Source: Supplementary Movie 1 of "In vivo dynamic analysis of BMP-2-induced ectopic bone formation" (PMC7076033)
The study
The authors implant a collagen sponge carrying 2.5 µg recombinant human BMP-2 under the back skin of mice, so that bone is induced in soft tissue, and image the site in living, anaesthetised animals by two-photon microscopy through inverted skin. They also test the effect of PTH.

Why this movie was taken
It is part of establishing the imaging method, under control conditions (no PTH). The mouse is a Col2.3-ECFP reporter. Cyan: osteoblasts expressing ECFP; red: blood vessels, labelled by intravenous rhodamine; blue: collagen fibres/bone (second harmonic generation). One field at the outer part of the implant, labelled Day 14 (after implantation). Time-lapse stacks were taken in 3-µm steps at 50–150 µm depth and shown as drift-corrected maximum projections. The clock runs from 0:00:00 to 3:00:00 over 19 frames, so about 10 min apart. Scale bar 100 µm; playback 3600×.

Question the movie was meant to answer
How are osteoblasts, vessels and collagen/bone arranged at the implant site, and do the cells move or change shape over three hours?

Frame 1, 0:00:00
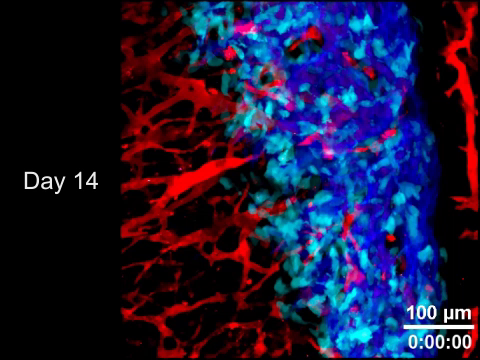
BMP-2 released from the collagen sponge has driven soft-tissue progenitors of the back skin to build bone where none belongs. In a similar mouse implant this ran through cartilage at day 7, with most of the implant mature bone by day 14 [PMC8963923]. Col2.3-ECFP marks the bone-forming result: the promoter fragment is active in fully differentiated osteoblasts [PMC5775424], and it can stay active in osteocytes. Bone formation also depends on vessels, which deliver oxygen, minerals and probably further progenitors.

By day 14 the implant's outer part holds an established bone-forming band, a few hundred micrometres wide. ECFP-positive osteoblasts crowd it as plump, polygonal or elongated cells, and second harmonic signal shows dense collagen among them, which could include remnants of the sponge. That collagen is strongest toward the smooth edge facing a branched outer vessel; at the opposite, ragged edge, osteoblasts border a branching, sinusoid-like network with little collagen signal. I suspect the smooth edge is the outer surface and the ragged one a younger front facing the implant interior, but one frame cannot establish this. Short rhodamine-filled segments cross the band, some within dark gaps resembling vascular channels, so the bone appears perfused, although projection can overlay structures at different depths.

The next three hours test whether these osteoblasts migrate or reshape, or remain anchored while secreting matrix.

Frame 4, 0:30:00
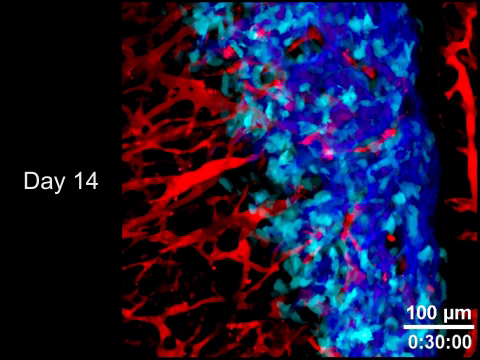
The osteoblasts stay anchored through the first half hour, as expected of matrix-secreting cells attached to bone or embedded in it. Individual ECFP-positive cells can be matched from start to end, and even the few isolated ones beyond the ragged edge, beside the widest sinusoid-like vessel, keep their places and outlines. Any displacement is well under one cell length, whereas migrating leukocytes in other tissues often cover several micrometres per minute. The collagen pattern is also unchanged. That does not mean secretion has stopped: bone matrix typically builds up by about a micrometre per day, too little to resolve here.

The vessels keep their branching layout, but their filling varies locally. One rhodamine-filled patch within the upper band shrinks early, while a segment entering the lower ragged edge looks brighter by 30 minutes. Uneven flow through these wide, interconnected channels could cause this, but slight tissue movement in depth could too, so I would not read it as vessel growth or regression.

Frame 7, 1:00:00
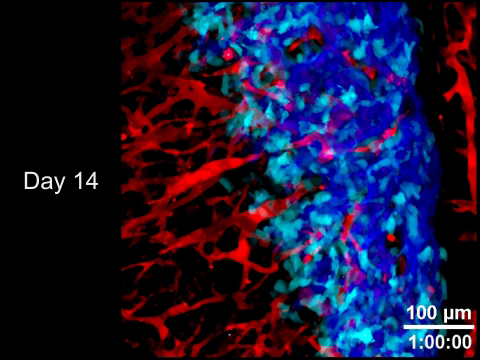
Blood signal is being redistributed within the existing vessels, while most osteoblasts hold still. Between 0:40 and 0:50, rhodamine appears in a stretch of some tens of micrometres just inside the ragged edge. It extends a segment crossing the bone toward the widest sinusoid-like vessel, leaving a gap, and is still there at 1:00. A second vessel, lower along that edge, stays better filled than at the start, having brightened mostly by 0:30. Sprouting endothelium usually advances only micrometres per hour, so new growth is unlikely; these are probably existing lumens. However, the osteoblast cluster beside the new stretch dims locally as the rhodamine appears, and a small rhodamine spot begins to show in a dark gap among its cells. A change in the depth sampled would do both, so refilling is not the only reading.

A wider loss of dye also begins. From about 0:40 the vessel outside the smooth edge weakens, by roughly a fifth over this half hour, and at 1:00 the widest interior vessel turns from uniformly bright to streaky as much of its signal falls below saturation. Red cells exclude plasma dye, so a change in their packing or flow could explain the streaks; dye clearance would also unmask them.

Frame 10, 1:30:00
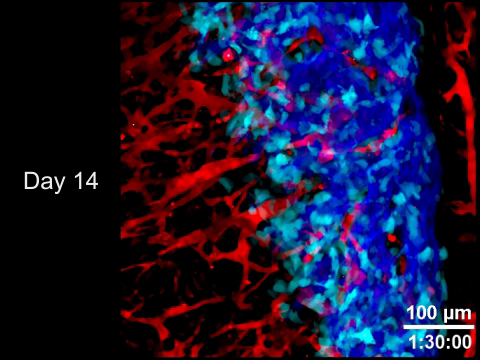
Most osteoblasts remain anchored at 90 minutes, but a few at the edges of the bone now look different. From about 1:20 a thin ECFP-positive strand appears beside an osteoblast at the upper smooth edge and reaches roughly 20 µm by 1:30, pointing outward. It could be a process being extended, or an inclined cell margin entering the sampled depth. Outside the ragged edge, the cell beside the widest vessel keeps its place, while two fainter signals near the bone trade brightness. Just inside that edge, a gap roughly 10 µm wide opens among osteoblasts around a rhodamine-filled core, as their ECFP signal dims there. This looks like a small vessel with osteoblasts around it coming into view, since a new vessel would hardly form so fast. The collagen pattern holds.

In the interior network, the branch node below the widest vessel loses some rhodamine and the outer vessel dims slightly more, while the second vessel entering the bone stays filled and a thin fork below the widest vessel brightens by 1:30. Dye clearance alone would not brighten one branch as others fade, so local flow or depth shifts probably contribute.

Near the upper ragged edge, diffuse filling gives way by 1:20–1:30 to small, bright, rounded spots. Plasma trapped between packed red cells in slow-flowing channels could produce these, as could phagocytes that have taken up dye; neither is identified here. The widest vessel remains streaky, so that change was not a single-frame flicker.

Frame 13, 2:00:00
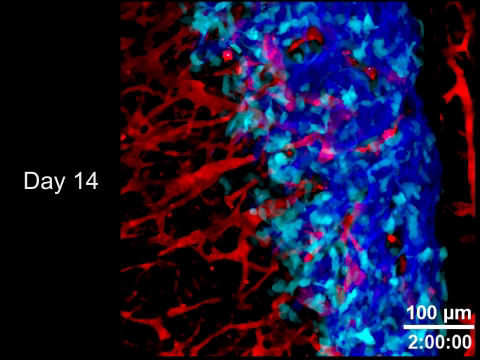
Blood signal keeps shifting between channels while most osteoblasts stay put. In the upper band, rhodamine spreads by 1:50 through a segment that was faint at 1:30, and the segment is brighter still at 2:00; a second, fainter channel crossing deeper into the band brightens with it. Appearance within 20 minutes suggests an existing lumen refilling, probably with plasma, rather than endothelial growth, although a depth shift could contribute. Meanwhile the lower vessel entering the ragged edge drops sharply by 1:50, its branch node dims a little, and the widest vessel fades further by 2:00. Gradual dye clearance may add to this loss, but it cannot explain the segments that brighten.

Near the upper ragged edge, the rounded spots give way to a thin, nearly continuous channel by 1:50–2:00. That favours broken-up plasma in a slow-flowing channel over dye-laden phagocytes, though cells moving away is not excluded.

The strand at the smooth edge stays about 20 µm long but shifts outward by several micrometres and gains a faint patch beside its tip. A growing process would more simply lengthen from a fixed base, so a tilted cell margin, sampled at a slowly changing depth, now looks the likelier reading, though real movement is not excluded. Elsewhere osteoblast bodies and collagen still match at two hours, so the bone-forming tissue looks largely stable on this timescale.

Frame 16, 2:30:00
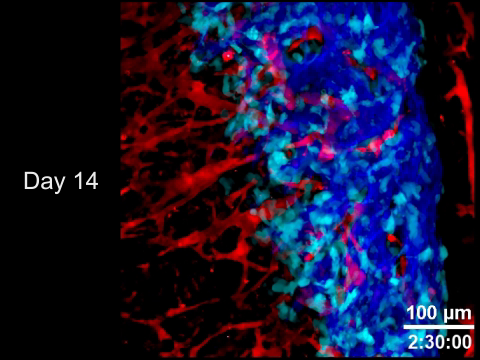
The perfused lumens go on losing rhodamine between 2:10 and 2:30, continuing a decline that began at about 0:40, while most osteoblasts and the collagen keep their layout. The widest interior vessel recovers briefly at 2:10, then dims and its bone-facing end thins. The vessel outside the smooth edge also looks narrower and weaker by 2:30. Loss on both sides of the bone suggests dye leaving the circulation, though reduced perfusion or a depth change could add to it; the narrower appearance need not mean constriction.

Local filling still differs from this trend. A thin channel beneath a cluster of bright osteoblasts, below the widest vessel's end, becomes more continuous by 2:20 and persists, and a segment nearer the smooth edge brightens at 2:20. Both are probably existing lumens.

At the upper ragged edge, an ECFP-positive cell outside the bone shrinks, turns irregular and loses much of its signal, while its bright neighbour stays. The cell could be dying, withdrawing or leaving the sampled depth. The strand at the smooth edge also drifts further outward and becomes beaded. Several edges changing together, while cell bodies deeper in the band do not move sideways, favours a slow depth shift or tissue deformation, and strengthens the caution that some vessel changes reflect sampling depth.

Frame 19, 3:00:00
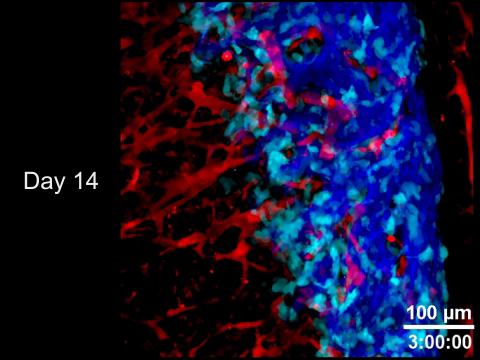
The interior network keeps losing rhodamine while some channels in the bone gain it, and most osteoblasts stay anchored to the end. The widest vessel dims further, the thin branches between its lower neighbour's node and the ragged edge fade or break up, and the vessel outside the smooth edge loses about a third of its remaining signal. The stretch just inside the ragged edge that filled between 0:40 and 0:50 also empties, so that link was transient. Dye clearance probably drives the general trend, with reduced flow a possible contributor. By 3:00, however, two segments in the upper band are brighter, so local refilling, or a depth shift, still operates.

Small rounded spots return near the upper ragged edge. A larger one nearby, about 10–12 µm across, has kept its place and brightness throughout while the vessels faded. It could be a phagocyte holding dye or a vessel seen end-on; steady signal fits the first somewhat better.

The irregular cell outside the upper ragged edge is reduced to faint fragments by 2:50, and the beaded strand at the smooth edge now looks separate from its osteoblast. Over three hours most osteoblasts show no clear migration, consistent with matrix-anchored cells, and the collagen layout largely holds. A few edge cells do change outline, through real reshaping or depth, and secretion itself was not measured.

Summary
BMP-2 from the implant has induced bone in soft tissue, and by day 14 its outer part holds a band roughly 250 µm wide. ECFP-positive osteoblasts crowd this band among second harmonic collagen, with a sinusoid-like network along its ragged edge, vessel segments inside it and a branched vessel beyond its smooth edge. From 0:00 to 3:00 most osteoblasts stay anchored, and the collagen largely keeps its layout.

The vessel signal changes most. The outer vessel and the interior network fade from about 0:40 to the end, losing roughly 70% and 45% of their signal. Against this trend, segments at the ragged edge fill within the first hour, and channels in the upper band brighten from about 1:50. Existing lumens probably receive varying plasma as dye clears. Slow depth drift is the main alternative: a rhodamine-filled gap opens among osteoblasts between 0:50 and 2:00, ECFP-positive cells brighten along the smooth edge throughout, and a cell-poor collagen patch emerges, all without the tissue shifting sideways.

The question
The movie answers the question partly. The arrangement is clear from 0:00: osteoblasts are interspersed with collagen, collagen is strongest toward the smooth edge, and vessels both border and enter the band. Maximum projection cannot show which osteoblasts actually touch a vessel or bone surface.

For movement, about nine in ten small regions of the osteoblast pattern can still be matched between 0:00 and 3:00, nearly all within about 3 µm. In culture, early osteocyte-lineage cells moved at 4.8 µm per hour and those in mineralising cultures at 0.7 [PMC6759523]; the first would show here, the second would not.

For shape, there are local exceptions. A thin ECFP-positive strand about 20 µm long appears beside a smooth-edge osteoblast from 1:20, shifts outward and becomes beaded, and a cell outside the upper ragged edge breaks into faint fragments between 2:10 and 2:50. The cell beside the widest vessel keeps its place, but its outline broadens and dims. Depth drift could explain all three, so reshaping is neither shown nor excluded. Matrix secretion remains untested.

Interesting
Osteoblasts and collagen are graded across the band: the ragged, vascular side has less collagen, and the smooth side is collagen-rich with fewer cells. This could mean that bone grows inward. Another day-14 field from this study also has its smooth edge beside vascular tissue. The gradient is clear, the growth direction a guess, and leftover sponge collagen could contribute: a day-7 field shows strong second harmonic signal before any ECFP-positive cells. Sequential calcein and alizarin labelling, imaged over days, would test it.

Channels in the upper band gain rhodamine while vessels on both sides lose it. Intermittent perfusion of bone vessels is possible, but my confidence is low given the signs of drift. A long-circulating dextran, line scans of red-cell speed and deeper stacks aligned in depth would separate these.

A rounded, rhodamine-bright spot at the upper ragged edge, about 10–12 µm across, keeps its place and brightness from 0:00 to 3:00 while the vessels fade. It could be a sessile phagocyte holding dye or a vessel seen end-on; the steady signal leans toward the phagocyte. Unprojected slices, a macrophage reporter and CD31 staining would decide.

